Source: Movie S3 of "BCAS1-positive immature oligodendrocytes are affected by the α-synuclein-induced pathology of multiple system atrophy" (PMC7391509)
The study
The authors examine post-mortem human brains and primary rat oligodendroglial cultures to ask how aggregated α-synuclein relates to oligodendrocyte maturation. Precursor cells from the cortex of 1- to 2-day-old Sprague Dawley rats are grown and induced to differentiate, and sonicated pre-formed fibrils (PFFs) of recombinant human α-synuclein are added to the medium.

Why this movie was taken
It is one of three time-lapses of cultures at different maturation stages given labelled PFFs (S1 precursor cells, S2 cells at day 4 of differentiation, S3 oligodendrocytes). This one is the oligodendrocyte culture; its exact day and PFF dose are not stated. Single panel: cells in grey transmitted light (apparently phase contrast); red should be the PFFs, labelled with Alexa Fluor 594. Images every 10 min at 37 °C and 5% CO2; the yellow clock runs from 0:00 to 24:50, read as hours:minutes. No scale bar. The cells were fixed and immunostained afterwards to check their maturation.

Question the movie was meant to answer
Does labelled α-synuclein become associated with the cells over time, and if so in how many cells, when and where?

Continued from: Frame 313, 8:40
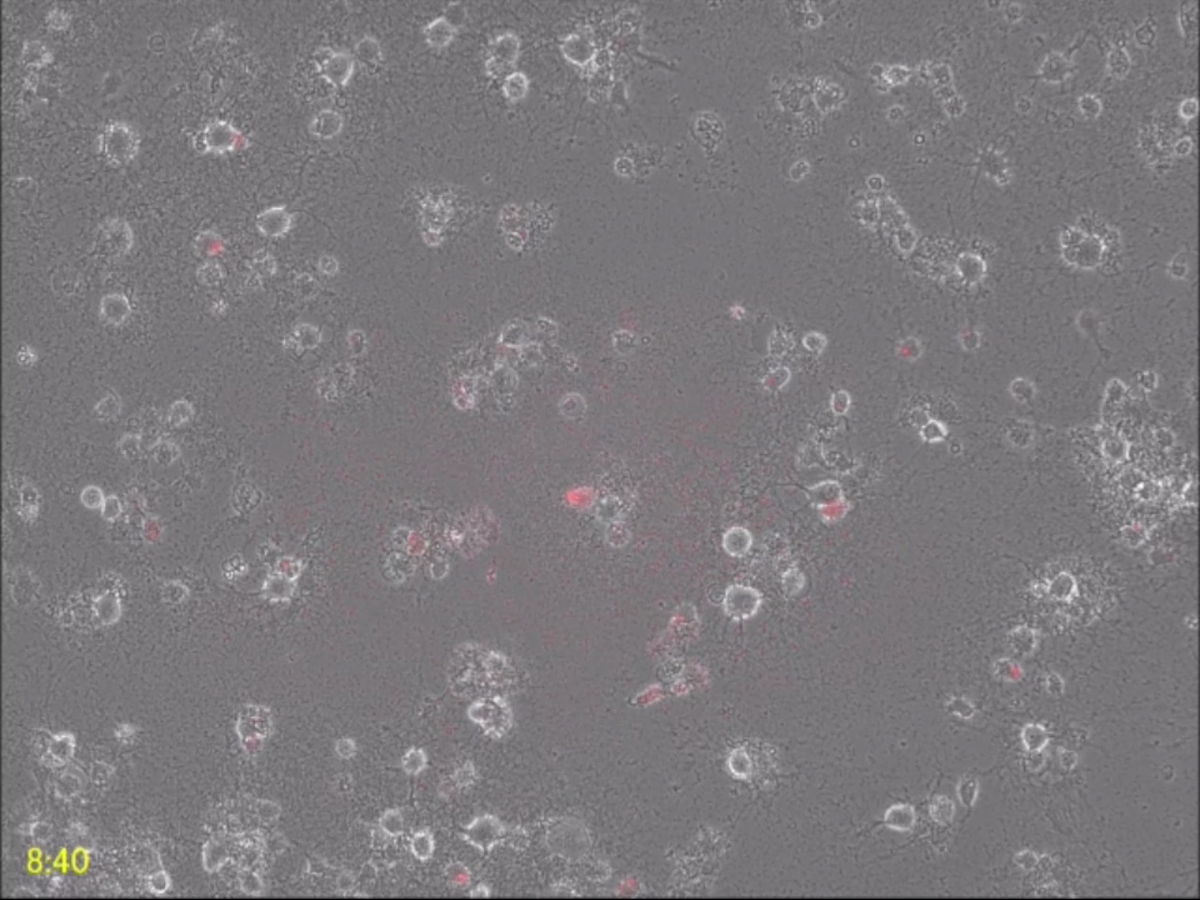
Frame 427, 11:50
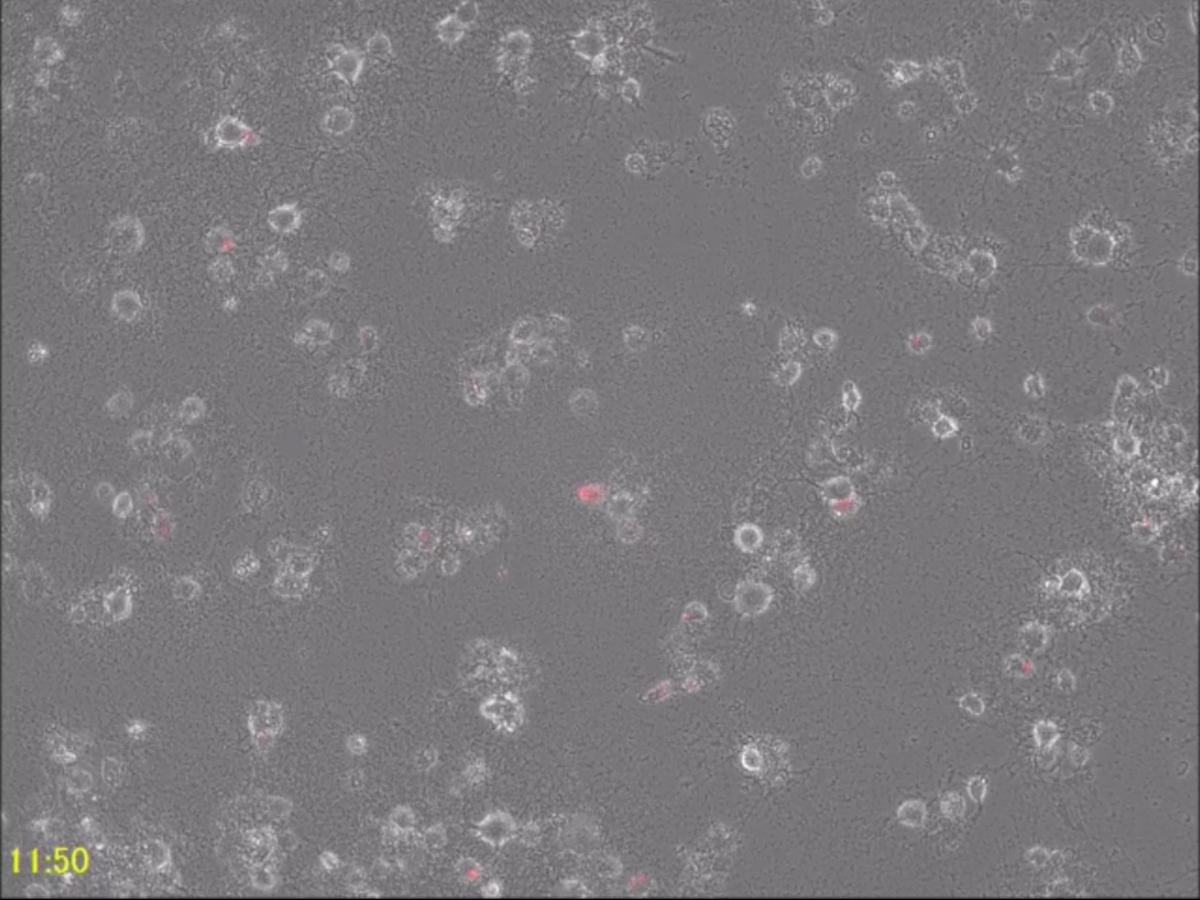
The oligodendrocytes keep failing singly over these three hours, and the large, refractile cells that had held out longest are no longer spared. The spiky soma near the upper-left edge is a pale ring by 9:10 and later only scattered granules. A small round cell near the bottom also becomes a ghost by 9:10. The lower of the two large ring-like somata right of centre stays bright until 11:40, then turns broad and pale by 11:50, as membrane rupture would produce, while its partner stays refractile. That soma never gained a clear focus, so visible accumulation is not required for death, though undetected fibrils could contribute.

Fibril label now weakens almost everywhere as the haze fades away. The strongest sites, including the central focus, the refractile cell's partner and the elongated remnant, stay in place but lose about 15 to 60% of their signal, while diffuse tint on several ghosts disappears and the compact labelled cell in the group left of centre loses its focus by 10:00. Because remnants and surviving neighbours dim together with the background, bleaching, weaker excitation or display clipping is likelier than cellular clearance, which is not excluded. No clear wave of new uptake appears.

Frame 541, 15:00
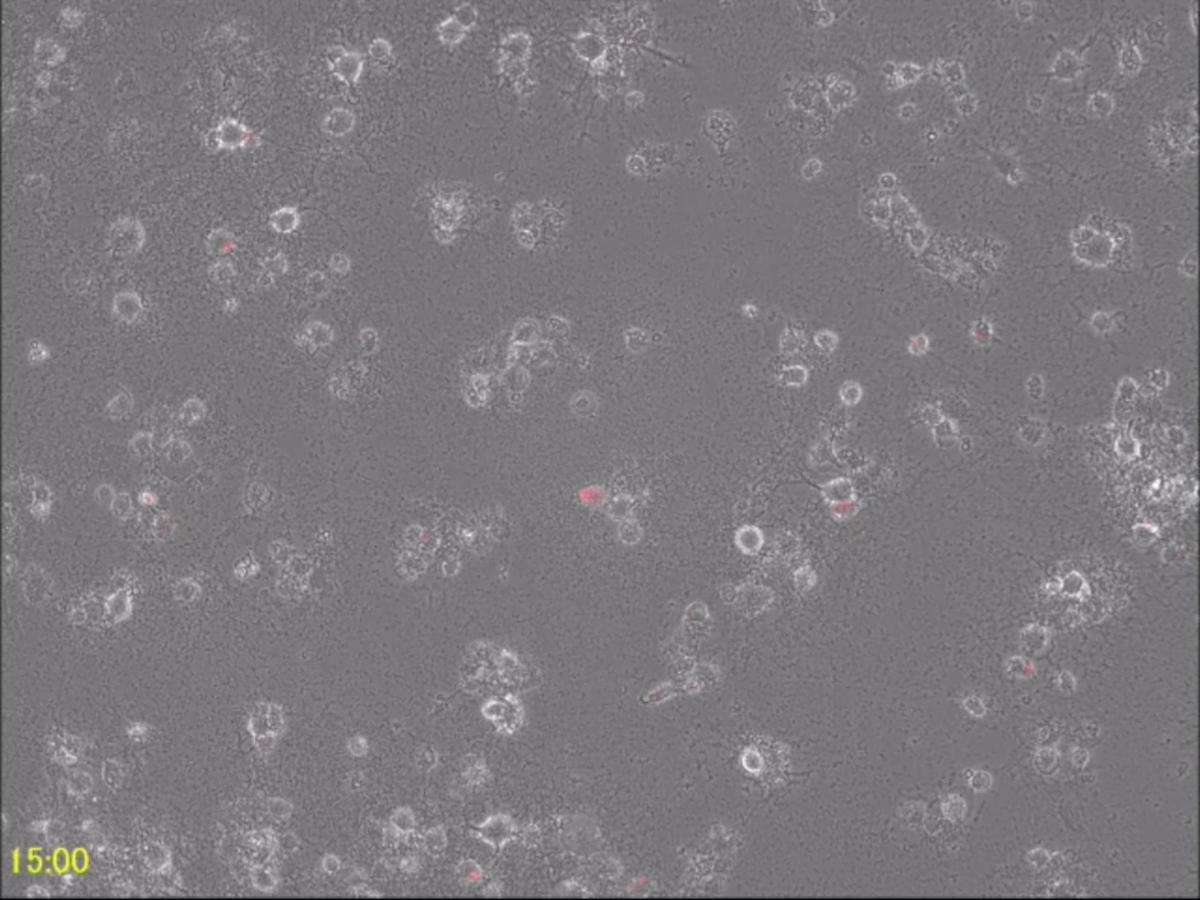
The oligodendrocytes continue to fail one by one, while fibril label strengthens at a few small cells against a general decline. The spiky soma near the lower right stays refractile until 13:40 and is a pale outline at 13:50, an abrupt loss that favours membrane rupture. Another, below the upper-right group, dims gradually between 14:20 and 15:00, so not every cell leaks at once. Neither has a clear focus. Two elongated cells round up during this period, one by 13:00 and one by 14:20; the first has faded by 14:50 while the other stays bright, so rounding and loss of refractility are separable steps.

Label strengthens intermittently on a small round cell right of centre from 12:20, where only traces showed before, so capture may be continuing. Far left, a faintly labelled body condenses into a bright granule between 13:50 and 14:20. Its label was there first, yet this cannot show that fibrils caused the condensation.

The isolated flat cell toward the right edge contracts into a compact, refractile, faintly labelled cell, as a living cell can by pulling in its processes. The central focus and the refractile cell's partner keep their places but are dimmer than at 11:50.

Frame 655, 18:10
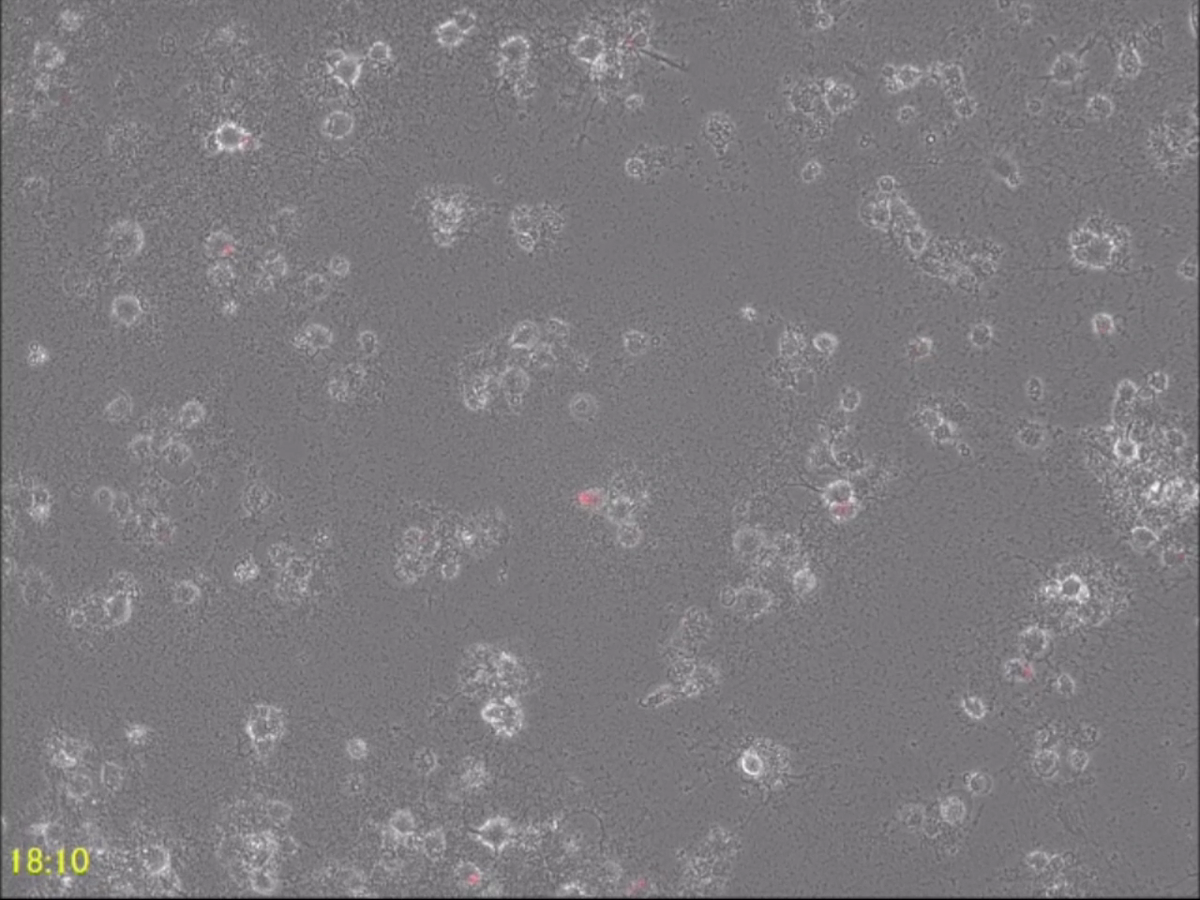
The oligodendrocytes keep dying, and fibril label keeps fading. The surviving large ring-like soma right of centre stays bright until about 16:30, dims by 17:00 and is a pale ghost by 17:40, so it outlasts its partner by about five hours without ever gaining a clear focus. Its fading takes about an hour, more like slow leakage than a single rupture. The refractile, process-bearing soma at upper left turns pale at 15:40 and leaves a granular arc in place, also unlabelled, which favours lysis over detachment.

The bright, labelled granule at far left loses both label and contrast between 16:40 and 17:00. It had condensed earlier, so it probably disintegrated or floated off with its fibrils, while fainter label beside it remains. Signal on the small round cell right of centre and on the elongated remnant also fades. Weaker excitation or bleaching probably contributes, since the central focus and the refractile cell's partner dim too, though both stay visible along with the contracted cell toward the right edge. Loss of a whole body, as at the granule, is therefore the only loss here that imaging alone would not explain. A spot beside the spiky top cell instead brightens slightly, possible new capture.

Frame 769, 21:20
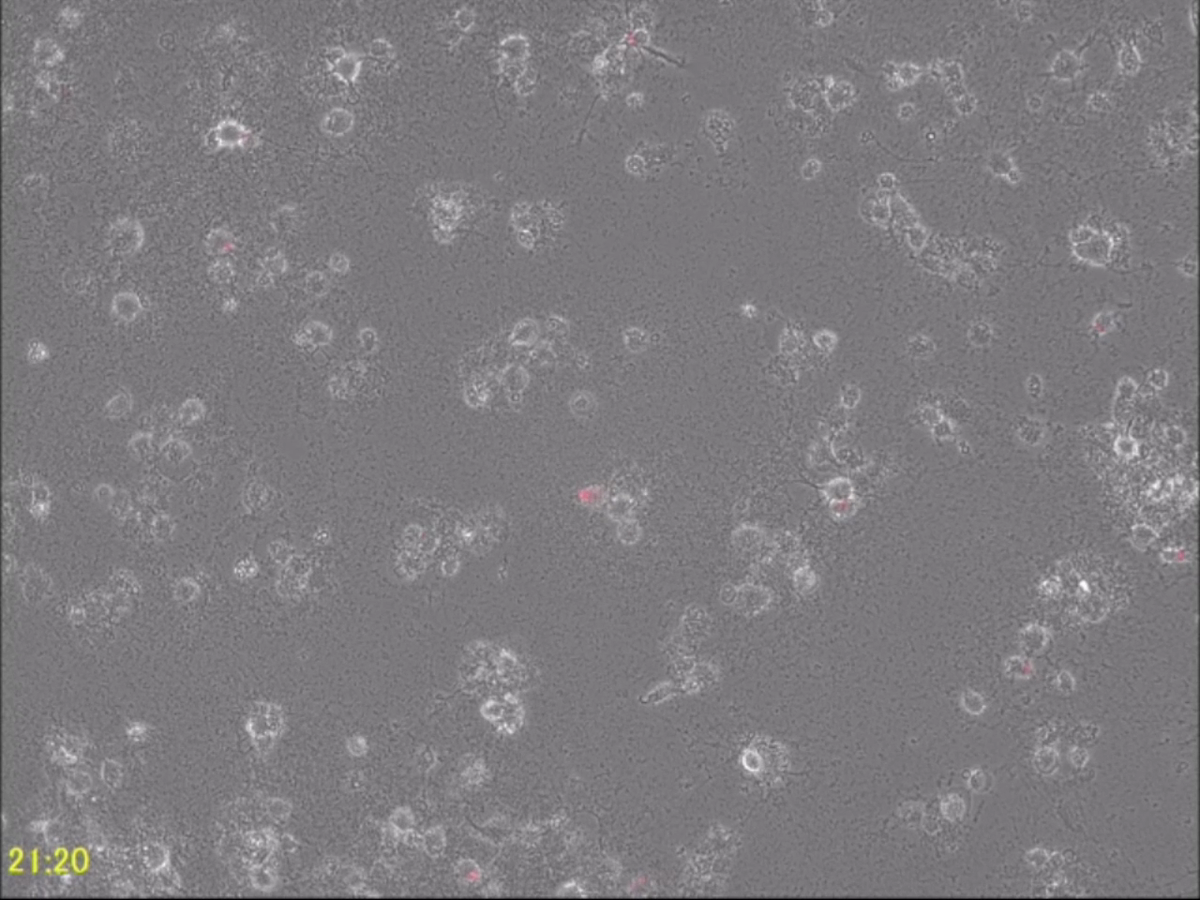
The remaining refractile oligodendrocytes keep failing, while fibrils stay concentrated at a few sites. The spiky soma in the broad granular fringe at lower right and the one near the bottom edge both hold until about 19:50 and collapse by 20:10, without a clear focus. The former leaves granules and, by 21:20, a bright bead, perhaps a condensed nucleus or cytoplasm. The spiky top cell collapses to a granular remnant by 19:00, but the spot beside it nearly doubles in strength, so capture there is now credible.

Near the right edge, a small cell's faint label roughly triples by 19:50, before the body turns compact and refractile at 21:20. Shrinkage alone therefore does not explain the rise; fibrils are probably being captured or clustered there. These two gains come while older foci keep dimming, so fibrils may still have been available and excitation had not simply failed. The contracted, labelled cell above loses its round rim and shows short dark processes again while keeping its focus, so it may be alive and re-spreading. The soma with the labelled partner and the star-shaped upper-left cell beside a small focus remain refractile: nearby visible fibrils do not mean prompt death.

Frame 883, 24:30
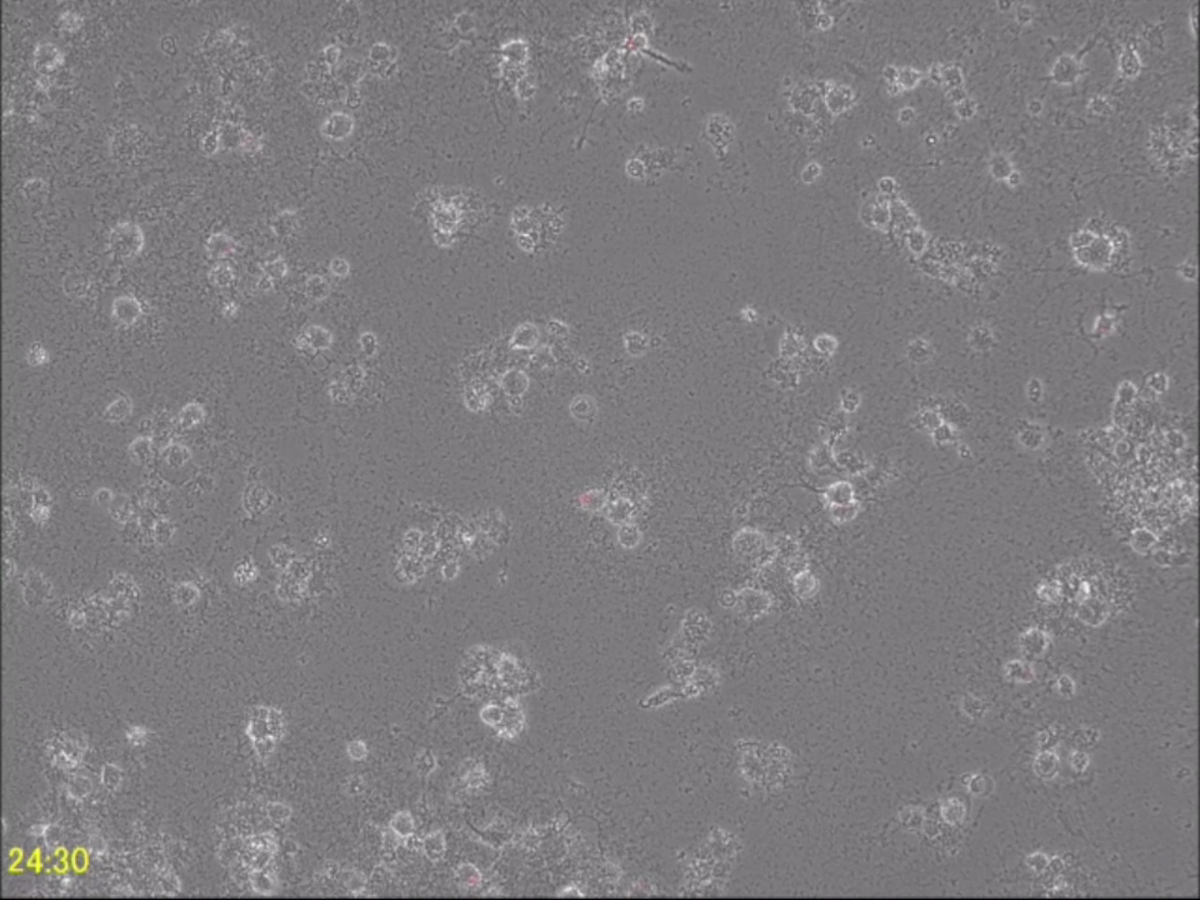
The last strongly refractile oligodendrocytes keep collapsing, and the fibril label shrinks rather than spreads. By 21:50 the bright-rimmed soma in the lower fringe and another in the right-edge cluster are gone, leaving granular patches. The spiky soma near the upper-left edge group fades by 22:50, and the star-shaped cell below it by 23:20. That cell had a faint focus beside it, which persists, so its fibrils may have contributed, but unlabelled cells die the same way, again in about one observation step.

The compact labelled cell at the right edge loses its signal and body between 22:20 and 23:20, probably by disintegrating or detaching. Label also weakens at the central focus and nearly disappears from the partner of the process-bearing soma, which stays refractile. Because several sites dim together, bleaching or weaker excitation is likelier than coordinated degradation, though clearance is not excluded. The contracted cell toward the right edge and the spot beside the top remnant still hold fibrils. Visible association therefore ends as it began, in a small minority.

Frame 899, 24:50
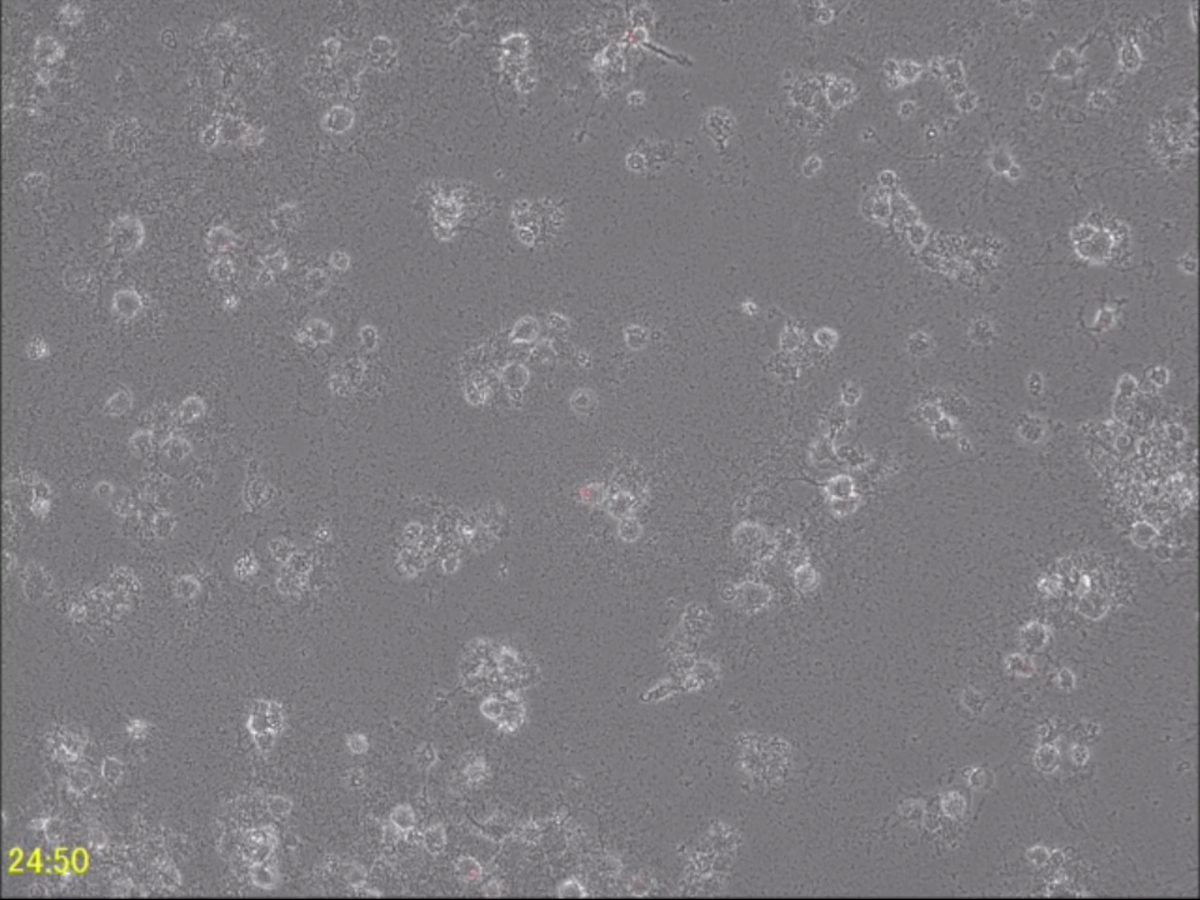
The culture is essentially static over these last twenty minutes, with no clear new lysis, uptake or movement of individual cells. The process-bearing soma right of centre stays refractile, and the ghosts and granular remnants keep their outlines, so the remaining material is still attached, dead or not.

Fibril label holds at the central focus, the spot beside the top remnant and the contracted cell toward the right edge. That cell's signal dims slightly, too little and too briefly to call release or degradation. The partner of the process-bearing soma still carries a thin trace.

Over the whole movie, convincing cell-associated signal begins around 2:20 and stays in a small minority of cells and remnants, some of it held for many hours. Most cells die without a visible focus, and many of the strongest foci formed on cells that had already collapsed. Whether bound fibrils are on the surface, in debris or in endolysosomes stays unresolved, and with such widespread death, scarce label may partly reflect failing endocytosis rather than maturation stage.

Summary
Oligodendrocytes grown without axons spread branched processes over the dish, and some cells or their remnants capture α-synuclein fibrils from the medium. Between about 0:50 and 1:30 their somata contract into compact discs. From about 1:20 they start to die, with a burst to about 2:30 and single failures afterwards. A refractile soma usually becomes a pale, attached ghost within one or a few intervals, which suggests membrane rupture, though some fade over an hour. Bright-rimmed cell area falls to about 60% of its 1:30 peak by 4:30 and to about 25% by 24:30.

Convincing fibril signal begins around 2:20, first on damaged cells and debris, then as compact foci by 4:30. Several of the strongest foci form on ghosts of cells seen to collapse 40 min to 2 h earlier; others lie on pale bodies beside refractile somata. At 11:50 foci stand out without the central haze, so uneven illumination cannot explain them. The main foci peak around 8:30 and then dim together, to about 40% by 15:00 and under 10% by 24:30, probably mostly through bleaching, weaker excitation or display clipping; clearance is not excluded. A few small sites still gain label after 15:00. Without fibril-free controls, the cause of death is unknown.

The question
Partly answered. The added fibrils become associated with cells, but visibly only with a minority and often after the cell has died. I estimate 10 to 20 labelled sites at 6:50 and 11:50 among more than 100 cells and remnants; about half a dozen or fewer remain at 24:50. The 0:00 and 0:10 images carry no fluorescence overlay and later ones appear clipped at a floor, so earlier or dim binding cannot be excluded. Foci are compact, often off-centre or on one member of a pair, with no obvious spread through arbors.

The companion movies differ sharply. By the same count, about 70 of 100 bright somata carry a spot at 8:00 in the precursor culture, and about 115 of 145 at 13 to 14 h in the day-4 culture, with no comparable loss of bright somata. Here it is about 10 of 55 or fewer. This fits weaker uptake by mature cells, but the widespread death seen only here confounds the comparison. The movie also cannot separate surface binding from internalisation or exclude autofluorescence in dead cells.

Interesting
First, contraction and rupture are separate steps: cells round together early but rupture hours apart. This could be a stress response followed by regulated lytic death such as necroptosis, or phototoxic injury; in other work light kills rat oligodendrocyte progenitors in culture (PMC5429800). The surviving companion cultures argue against fibrils or light being lethal at every stage, if doses were equal, which is not stated. I am fairly sure of the sequence, not the pathway. Fibril-free and unilluminated controls, a membrane-impermeant dye and necroptosis or caspase inhibitors would test it.

Second, label often follows death rather than predicting it. Both large ring-like somata right of centre die without a clear focus (by 11:50 and 17:40), whereas many strong foci appear on remnants after collapse. Exposed membrane, nuclear material or debris may trap fibrils. I am fairly sure of the order, not of the binding site. Adding labelled fibrils or a labelled control protein to cells killed beforehand would test it.

Third, strong foci often sit in a small pale body beside a refractile soma (6:50, 11:50). Some of these bodies lost their own bright rim earlier, so dying neighbours acting as fibril sinks are likelier than endosomal clusters in the survivor. I am moderately sure. Confocal imaging with membrane and LAMP1 markers, plus quenching of extracellular fluorescence, would distinguish them.

